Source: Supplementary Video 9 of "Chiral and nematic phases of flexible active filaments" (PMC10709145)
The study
FtsZ is a bacterial tubulin homologue that polymerizes into treadmilling filaments (growing at one end, shrinking at the other) and builds the cell-division ring. The authors combine purified proteins on flat lipid membranes with simulations to ask how the properties and density of single filaments relate to large-scale patterns.

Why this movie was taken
It tests a point mutant, FtsZ L169R (leucine 169 changed to arginine), previously described as having increased lateral interactions. There are no cells. Alexa488-labelled FtsZ L169R (bright on dark) is recruited to a supported lipid bilayer by its membrane anchor FtsA (0.2 µM, not labelled), with ATP and GTP, and imaged by TIRF microscopy. Seven panels in a row, left to right: 0.625, 0.9, 1.15, 1.25, 1.5, 2.0 and 3.0 µM FtsZ L169R. Acquired at 0.5 frame per second; clock at top left of the panels, from 00:00 to about 11:30 min. Each panel has its own scale bar, and magnification may differ between panels.

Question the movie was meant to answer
What pattern does the mutant protein form on the membrane at each concentration, and how does that pattern behave over time?

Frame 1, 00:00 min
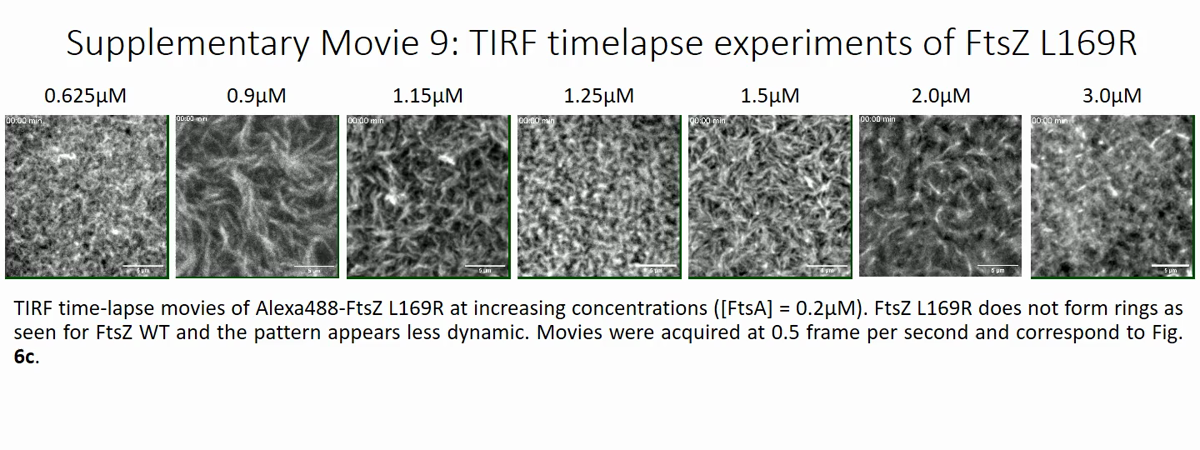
FtsZ L169R has already polymerized on the membrane at every concentration, so the clock starts with assembly under way. FtsZ binds GTP and joins end to end into polar filaments; GTP hydrolysis lets subunits leave one end while others add at the opposite end, so filaments treadmill although each bound subunit stays put. ATP-bound FtsA holds them on the bilayer, where they can meet, align and bundle. In earlier work, wild-type filaments on such membranes form rotating vortices (PMC5979038). L169R pairs its protofilaments even beside FtsA (PMC5508204) and is reported to hydrolyse less GTP and hardly depolymerize (PMC11473364), so the experiment changes both attraction and turnover.

The mutant forms a fine, mottled mesh at 0.625 and 1.25 µM, and short, interwoven bundles at 1.15 and 1.5 µM. At 0.9 µM, long bundles splay and converge into an aster-like focus; all panels span about 20 µm, so this greater length is real. At 2.0 µM, scattered arcs, one curling around a bright cluster, stand out from a diffuse layer; at 3.0 µM, straight streaks about 2 µm long and an arched bundle do. Bundle size therefore does not simply follow concentration, perhaps because samples differ in age or assembly history. I see no field of closed rings. Turnover cannot be judged from one frame.

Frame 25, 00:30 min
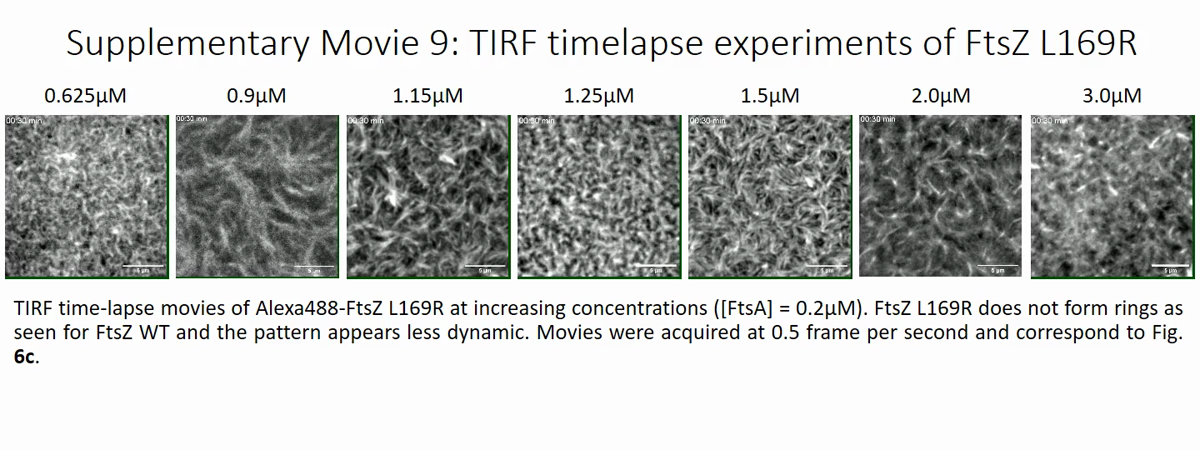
FtsZ L169R changes contacts within half a minute at some concentrations but holds its pattern almost fixed at others. The clearest change is at 0.9 µM: the aster-like focus gradually loses its sharp rays, and bundles blend into a more even background, although their broad course survives. Filaments are probably splaying from the bundles; frame grain also grows, so dye bleaching and slight defocus probably contribute.

At 1.15 and 1.5 µM, small bundles shift, yet none closes into a lasting ring. The signal at 1.15 µM also begins to rise between the bundles, so mutant protein is probably still being recruited there. The mesh at 1.25 µM and the arcs at 2.0 µM, including the curl around its cluster, stay almost unchanged. At 3.0 µM, the arched edge bundle brightens in place, and the streaks at the left edge and mid-field keep their sites.

Wild-type ends treadmill at about 50 nm/s (PMC6917738), or roughly 1.5 µm in this time. Bundles that stay put this long fit slower turnover in the mutant, although new filaments following old tracks would look the same.

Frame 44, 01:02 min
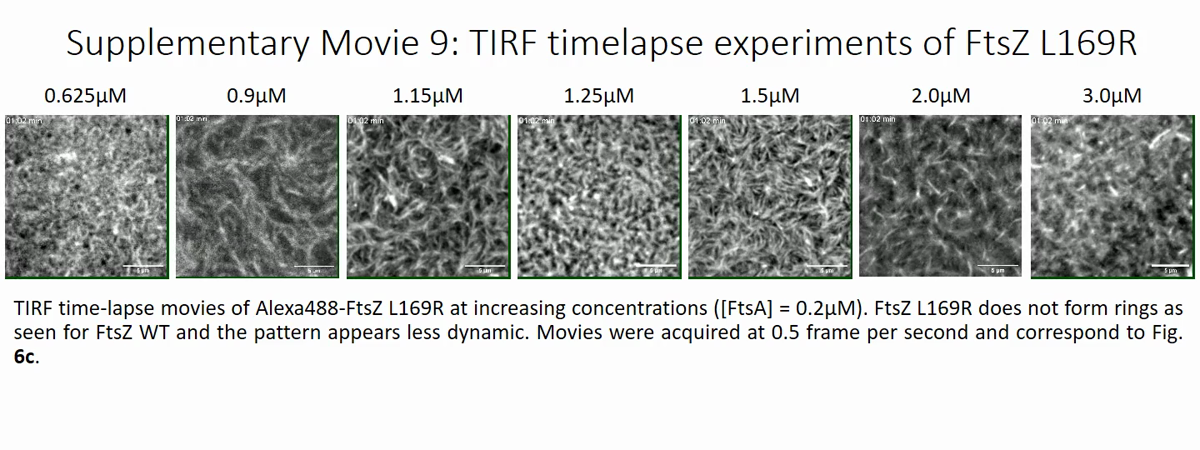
FtsZ L169R keeps redistributing filaments among its bundles without changing the kind of network at each concentration. At 0.9 µM, broad bundles give way to narrower strands that wrap around filament-poor gaps, and one hooks around a rounded gap beside the aster; some main tracks hold their course. Strands look distinct again, but the contrast lost earlier does not return, so bleaching probably adds to the loss of filaments from bundles.

At 1.15 µM, bundles bend into a loose, multistrand loop beside the upper clump, broader and more ragged than a wild-type ring. Signal between bundles goes on rising, so recruitment probably continues. At 2.0 µM, the curl and most arcs keep their places, so these curved paths last for at least a minute. At 3.0 µM, the arched edge bundle becomes brighter and more continuous, probably as filaments add to it.

The mesh at 0.625 µM rewires locally, while that at 1.25 µM hardly changes. Bright clumps at 0.625 and 1.15 µM stay in place, probably as poorly exchanging aggregates, so the changes around them are not drift.

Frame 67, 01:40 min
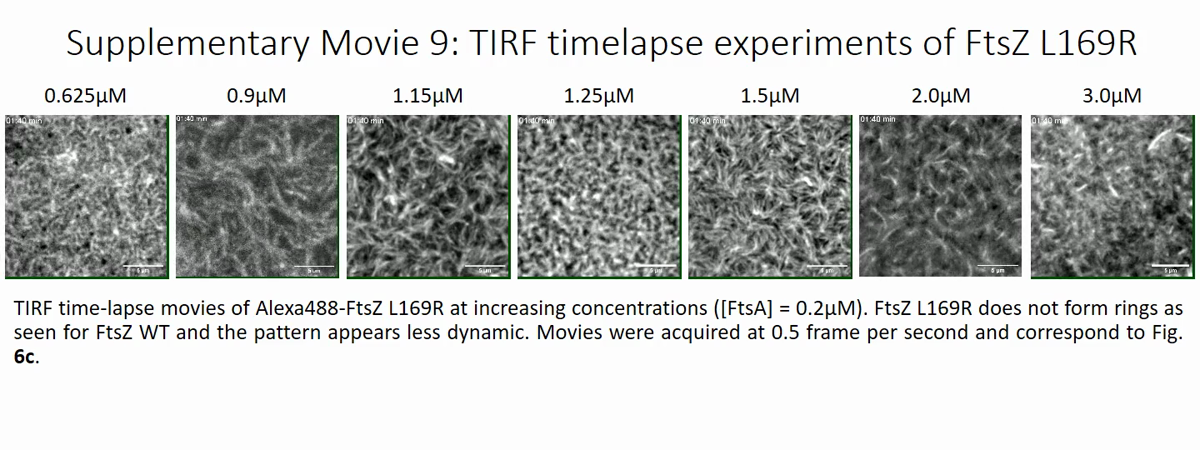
FtsZ L169R keeps rerouting strands at 0.9 µM, where a compact bright clump also builds up at the left edge within tens of seconds and stays. It is probably an aggregate or a dense knot of bundles. Nearby strands continue to bend around filament-poor gaps, which change shape while the main tracks and the hooked strand beside the aster persist.

At 0.625 µM, short curved strands take new paths, but the mesh does not become coarser overall; the curled clump, a compact spot and several round dark gaps hold their places. Even sparse mutant protein thus forms a connected mesh rather than separate rings.

The loose loop at 1.15 µM shrinks and loses its double outline, supporting the view that it was a passing arrangement of bundles. The left clump there fades relative to the network around it, so it may exchange or lose some protein.

At 2.0 µM, the curl remains at its site around the bright cluster: its filaments may turn over along the same path or simply persist. The 1.5 µM network rewires locally, the 1.25 µM mesh is nearly static, and the edge bundle at 3.0 µM persists.

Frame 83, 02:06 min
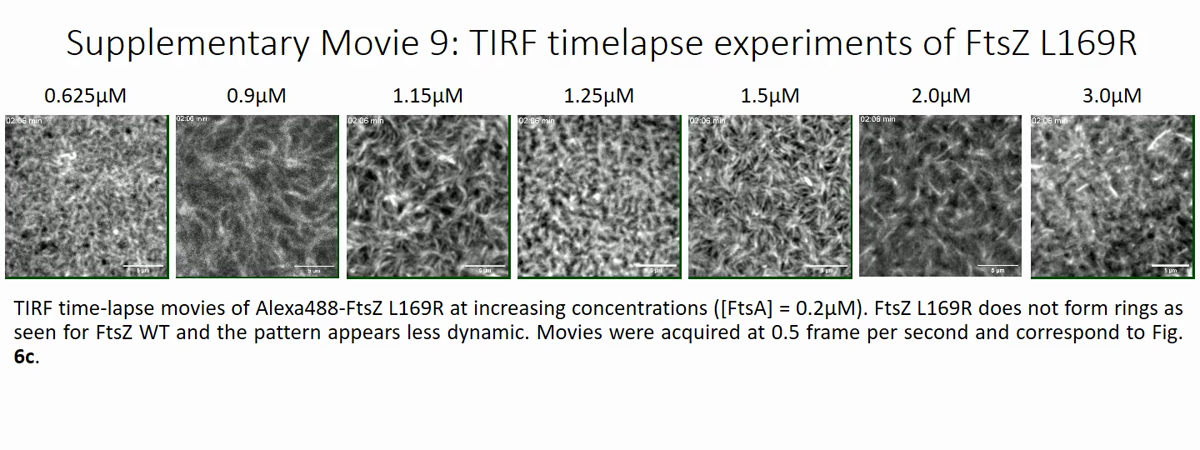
FtsZ L169R begins to clear a filament-poor gap beside the upper clump at 1.15 µM, and the bundles along its border become more distinct and curved. Lateral attraction probably holds filaments in these borders while the few that leave the space are not replaced. The borders are shared with neighbouring bundles, unlike separate wild-type rings. The upper clump stays put, and the left one stays compact but goes on fading relative to the network.

At 0.9 µM, the aster-like focus flattens into a band from which strands still fan, while the hooked strand wraps further around the rounded gap beside it, again a loop within the network. At 2.0 µM, the curl is fainter but keeps its path among arcs that hold their places. At 3.0 µM, the edge bundle keeps its arch, and the mid-field and left-edge streaks remain where they were. Long bundles at high concentration therefore appear to turn over slowly. The 0.625 and 1.5 µM networks change only locally, and the 1.25 µM mesh hardly at all.

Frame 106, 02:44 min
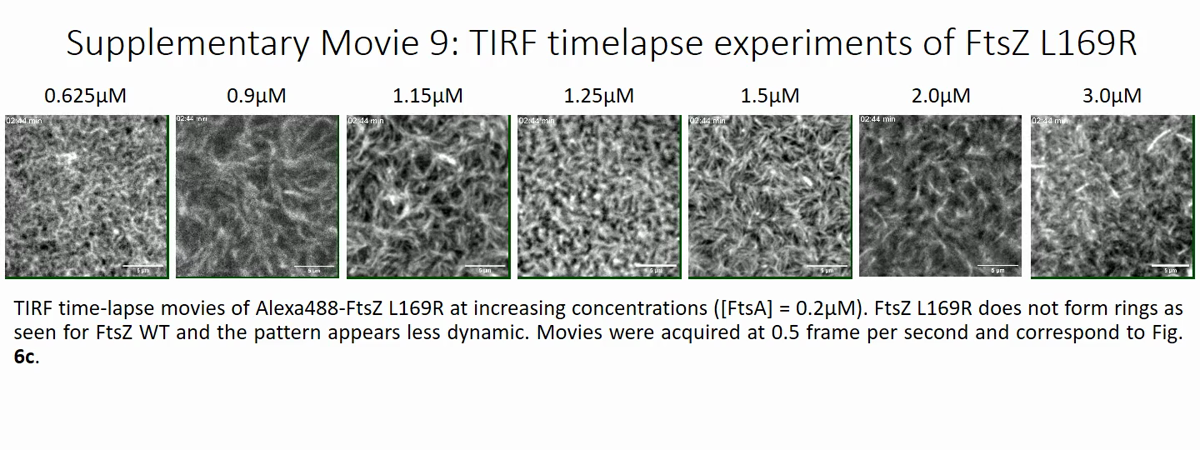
FtsZ L169R builds a second junction at 0.9 µM while the first one spreads. By about 02:28, the hooked strand beside the old aster has tightened into a bright point some 2 to 3 µm from the original focus, and a straight trunk runs down from it along a filament-poor gap. The old focus persists as a band with a fan of strands. Filaments from the loop and trunk are probably captured where their tracks cross, and lateral attraction then holds them together.

At 0.625 µM, the fine strands rewire around the stationary clump, but several small dark gaps hold their positions. Filaments may be following existing neighbours rather than entering these gaps, although local membrane defects could exclude them too.

At 1.15 µM, the gap beside the upper clump goes on deepening, so its opening is a sustained change rather than a flicker. At 3.0 µM, the edge bundle shows a short side arm, and the mid-field and left-edge streaks persist. The arcs at 2.0 µM and the mesh at 1.25 µM keep their pattern. No field of rings appears.

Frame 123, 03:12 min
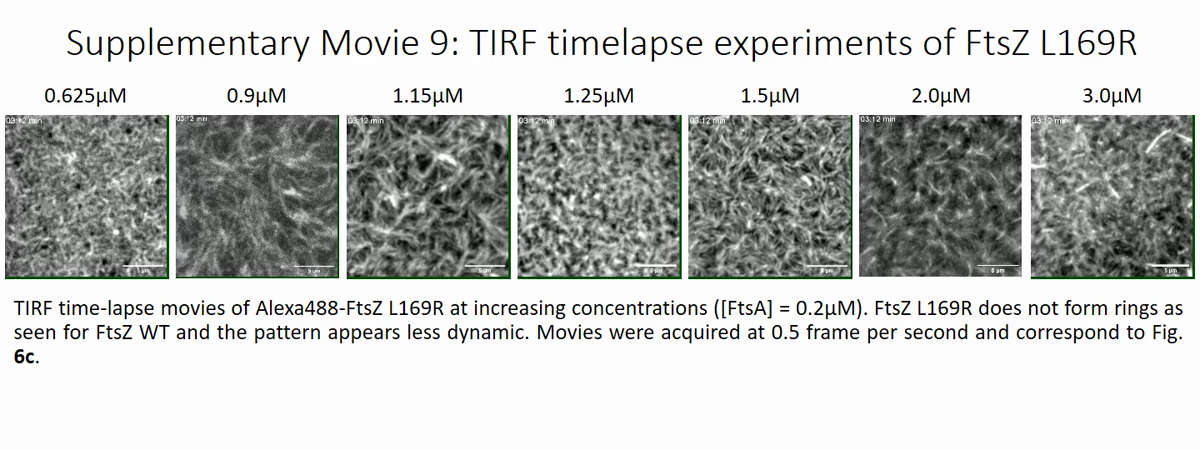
FtsZ L169R continues to rearrange its bundles around a few long-lived tracks and junctions. At 0.9 µM, the newer junction and the band left by the old aster now coexist; strands fan from the band, partly recalling the opening layout, while a short bundle below it brightens and the gap beside the trunk becomes shallower. Filaments probably keep feeding along shared tracks and splay where lateral contacts loosen, so junctions survive although their arms change.

At 1.15 µM, the gap beside the upper clump reaches its deepest so far, bordered by a continuous curved bundle. Lateral contacts seem able to keep a border sharp for at least half a minute, yet it still merges with neighbouring bundles.

At 0.625 µM, strands rewire without a change in mesh size. The compact bright spot in the lower part of the field stays put, as it has from the start, and the most persistent round gaps remain, which fits defects in the bilayer. The curled clump fades slightly.

At 3.0 µM, the arched edge bundle and the streaks remain. The 1.25 and 2.0 µM patterns hardly move, and no field of rings appears.

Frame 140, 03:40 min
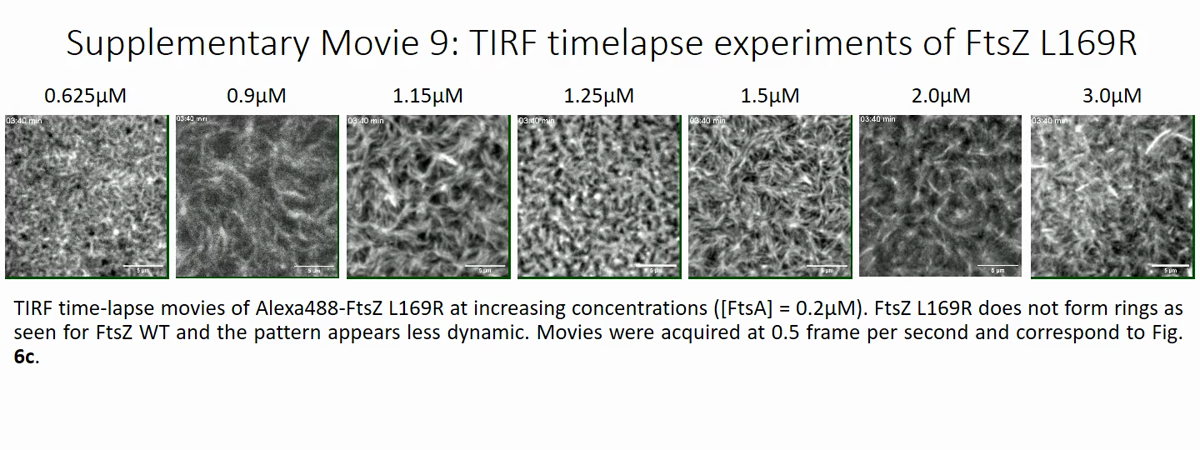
FtsZ L169R swaps straight, splayed bundles for curved ones where its bundles are long, while its denser patterns stay nearly fixed. At 0.9 µM, the fan from the old focus gradually loses its distinct rays, and broader, hazier bands bend around filament-poor regions; the newer junction and its trunk stay bright. Lateral contacts probably hold filaments together only until turnover or bending redirects them. Slight defocus could add to the haze, but not to the new paths.

At 1.15 µM, the gap beside the upper clump persists, and a second filament-poor space opens below it. Focus softens slowly here, so its borders look smoother than they are.

At 2.0 µM, the long-standing curl still wraps around its bright cluster, with neighbouring arcs feeding into it, so it is not an isolated ring. Mutant bundles can evidently follow curved paths, although companion force-microscopy recordings of this mutant show straight filaments.

The mesh at 1.25 µM looks slightly coarser without changing its pattern, which suggests focus rather than bundling. At 3.0 µM, the left-edge streak reaches further into the field, and the edge bundle and mid-field streaks persist.

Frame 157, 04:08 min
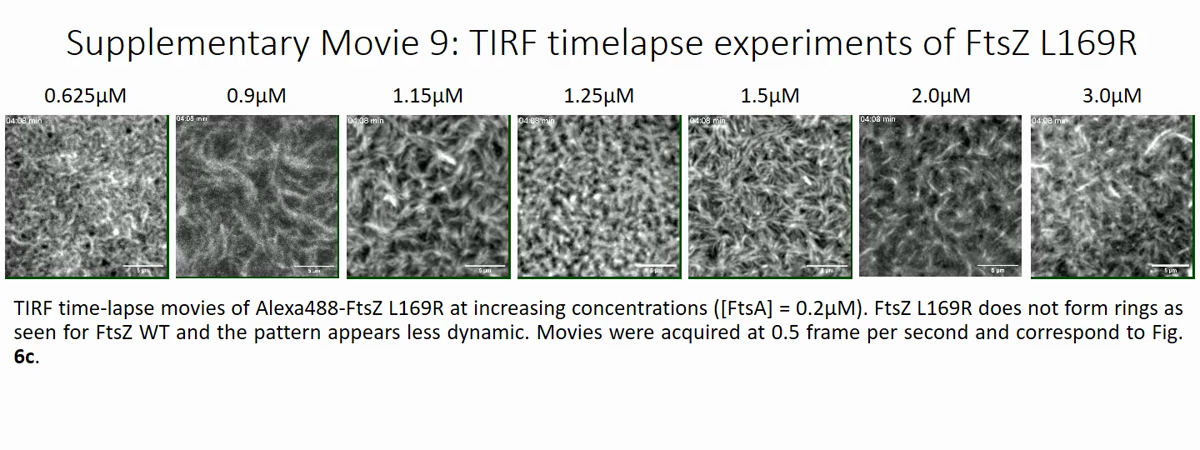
FtsZ L169R draws its long bundles back into distinct strands without rebuilding the opening aster. At 0.9 µM, the hazy bands sharpen into narrower strands that curve through the field and splay below, while the newer junction holds and a small rounded gap appears between the bundles at the foot of its trunk. Filaments have probably regained lateral contacts along shared tracks while others are rerouted; sharper focus may help, but cannot explain the altered paths.

At 1.15 µM, bundles go on bordering the gap beside the upper clump, which has now stayed open for more than a minute, and the smaller space below it. Their borders merge with neighbouring bundles, so the mutant bends locally without separating into rings. Both bright clumps hold their places, consistent with slow exchange.

At 2.0 µM, the curl and most surrounding arcs keep their paths. At 3.0 µM, the left-edge streak, the mid-field streaks and the arched edge bundle all remain. Such stable paths at high concentration fit the greatly inhibited depolymerization reported for this mutant (PMC11473364). The 0.625 and 1.5 µM networks rewire locally.

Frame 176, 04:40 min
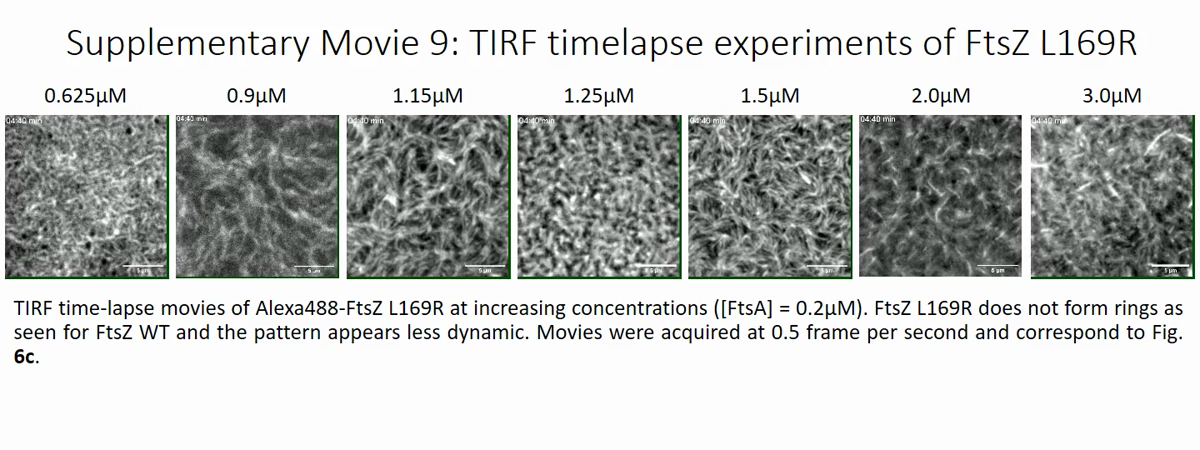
FtsZ L169R keeps some bundle arrangements in place while strands around them change course. At 1.15 µM, curved bundles still border the filament-poor gap beside the upper clump, which has now lasted about two minutes. Lateral contacts probably guide new filaments along this border, or its filaments simply turn over slowly; either way it still merges with surrounding bundles. The finer strands at the end appear within seconds, so sharper focus is likelier than sudden unbundling.

At 0.9 µM, the newer junction remains bright, and strands from its trunk split into a looser, branching web below. The junction thus persists while its arms are exchanged.

At 3.0 µM, the left-edge streak, mid-field streaks and arched edge bundle hold their places. At 2.0 µM, the curl and its neighbouring arcs also stay on the same paths, with changes mainly in brightness along them. The 1.25 µM mesh is nearly static, apart from brief defocus, whereas the 0.625 and 1.5 µM networks rewire locally around their fixed clumps. Turnover is therefore visible mostly in the thinner networks.

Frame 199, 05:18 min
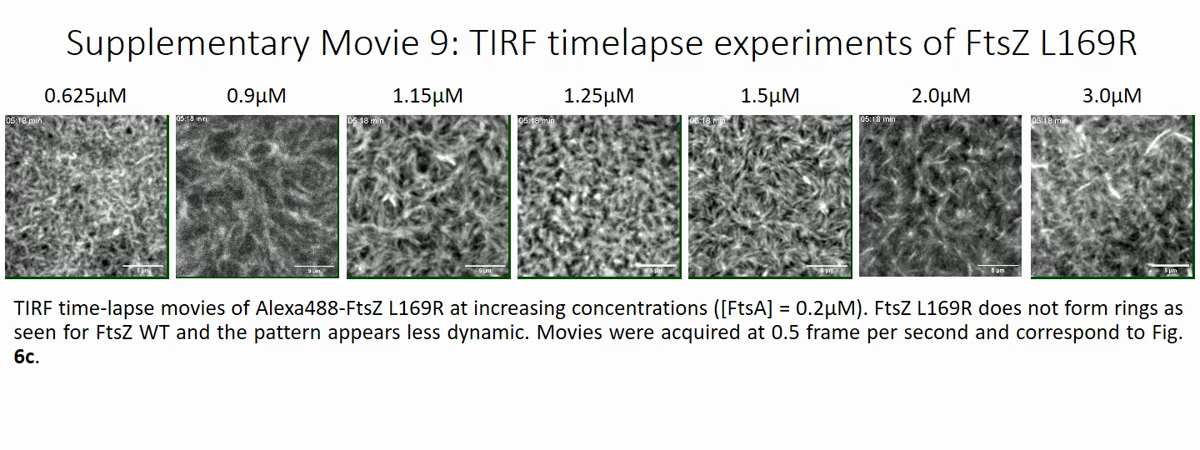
FtsZ L169R closes a loop beside the junction at 0.9 µM. The strand hooked around the rounded gap there becomes continuous, enclosing an oval about 3 by 2 µm, with the junction as a bright point on its border. Below, strands gather into a broad trunk that splays. The loop shares its border with neighbouring strands, so it is part of the network and much larger than a separate wild-type ring. Long bundles held side by side probably bend together here.

At 1.15 µM, an arched bundle right of the upper clump, the gap beside that clump and a star-like junction below all persist, although finer strands around them change. The mesh at 1.25 µM blurs for a moment, then recovers with its main gaps in place, which indicates defocus rather than bundling.

At 1.5 µM, short strands converge on a compact bright point near the right edge and radiate from it, a small aster, probably built by end-on capture. At 3.0 µM, a mid-field streak thickens and reaches about 2.5 µm beside the enduring edge bundle. The arcs at 2.0 µM keep their paths.

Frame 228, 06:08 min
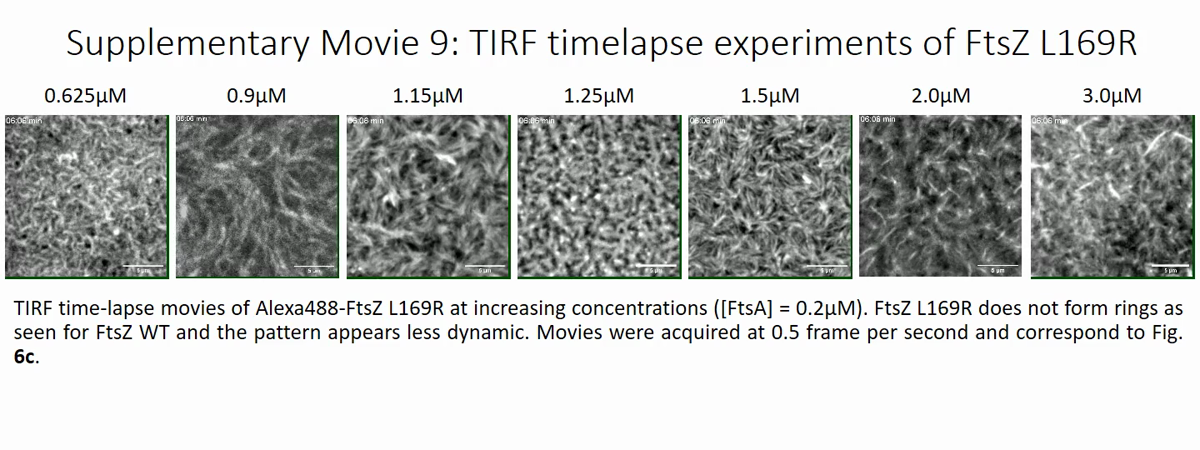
FtsZ L169R bends its long bundles at 0.9 µM into a broad set of nested arcs, its most extensive curved arrangement so far. The broad trunk loosens, and strands then curve around a filament-poor region in the left half of the field, while others still splay below. Meanwhile the oval loop beside the junction stays closed, and the smaller rounded gap at the foot of the trunk becomes clearer. Lateral contacts probably align neighbouring filaments along a shared curve. The arcs are micrometres across and continuous with the network, so this is collective bending rather than closure into wild-type-like rings.

At 0.625 µM, strands rewire while the curled clump, the compact spot and the round gaps hold position; such lasting gaps could be membrane defects. At 1.15 µM, the border of the gap beside the upper clump looks softer, but the gap keeps its depth and the field has drifted out of focus, so this is not a loss of filaments. The small aster at 1.5 µM remains. At 3.0 µM, the mid-field streak and the arched edge bundle both endure, and the 2.0 µM arcs keep their paths.

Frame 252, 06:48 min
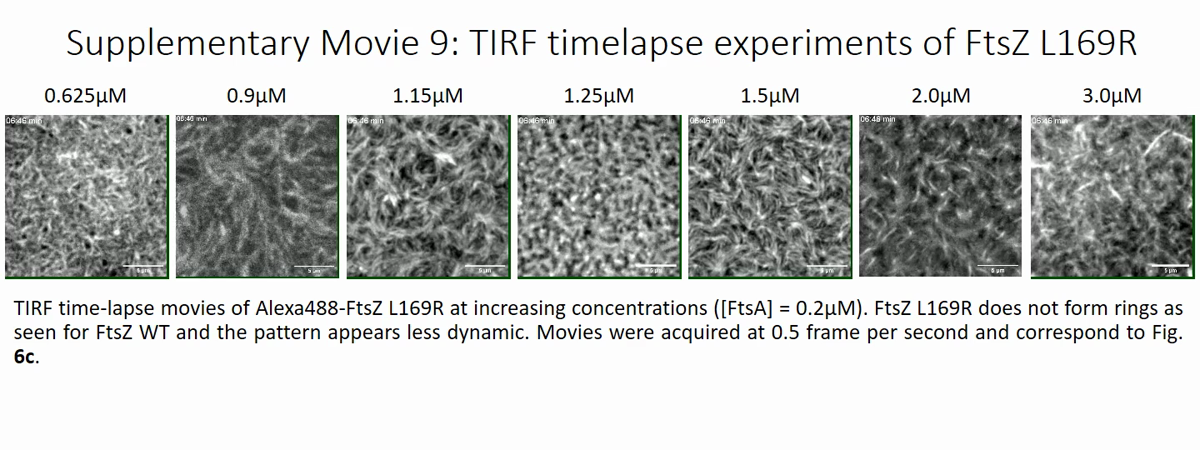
FtsZ L169R bends its bundles more tightly at 1.15 µM around small filament-poor gaps. The gap beside the upper clump darkens and rounds over about 20 seconds, and a second, smaller curl forms right of mid-field. Lateral contacts tie each border into neighbouring bundles and prevent separate rings. The curvature probably comes from bundles bending together: companion force-microscopy recordings show that single filaments of this mutant are straight. The long bundle at lower left frays into finer strands. Sharper focus adds to the fine detail in the last seconds, but the curls appear earlier.

At 0.9 µM, the nested arcs gradually open into strands that splay downward, so that broad curvature was transient. The oval loop beside the junction does not open, and the smaller rounded gap at the foot of the trunk darkens. Some loops therefore last for minutes within the network.

At 1.5 µM, the small aster loses its bright centre, so it was an assembly of strands rather than a fixed aggregate. At 3.0 µM, the mid-field streak now measures about 3 µm, and the edge bundle endures. The 2.0 µM arcs keep their paths, and the 0.625 µM network rewires locally.

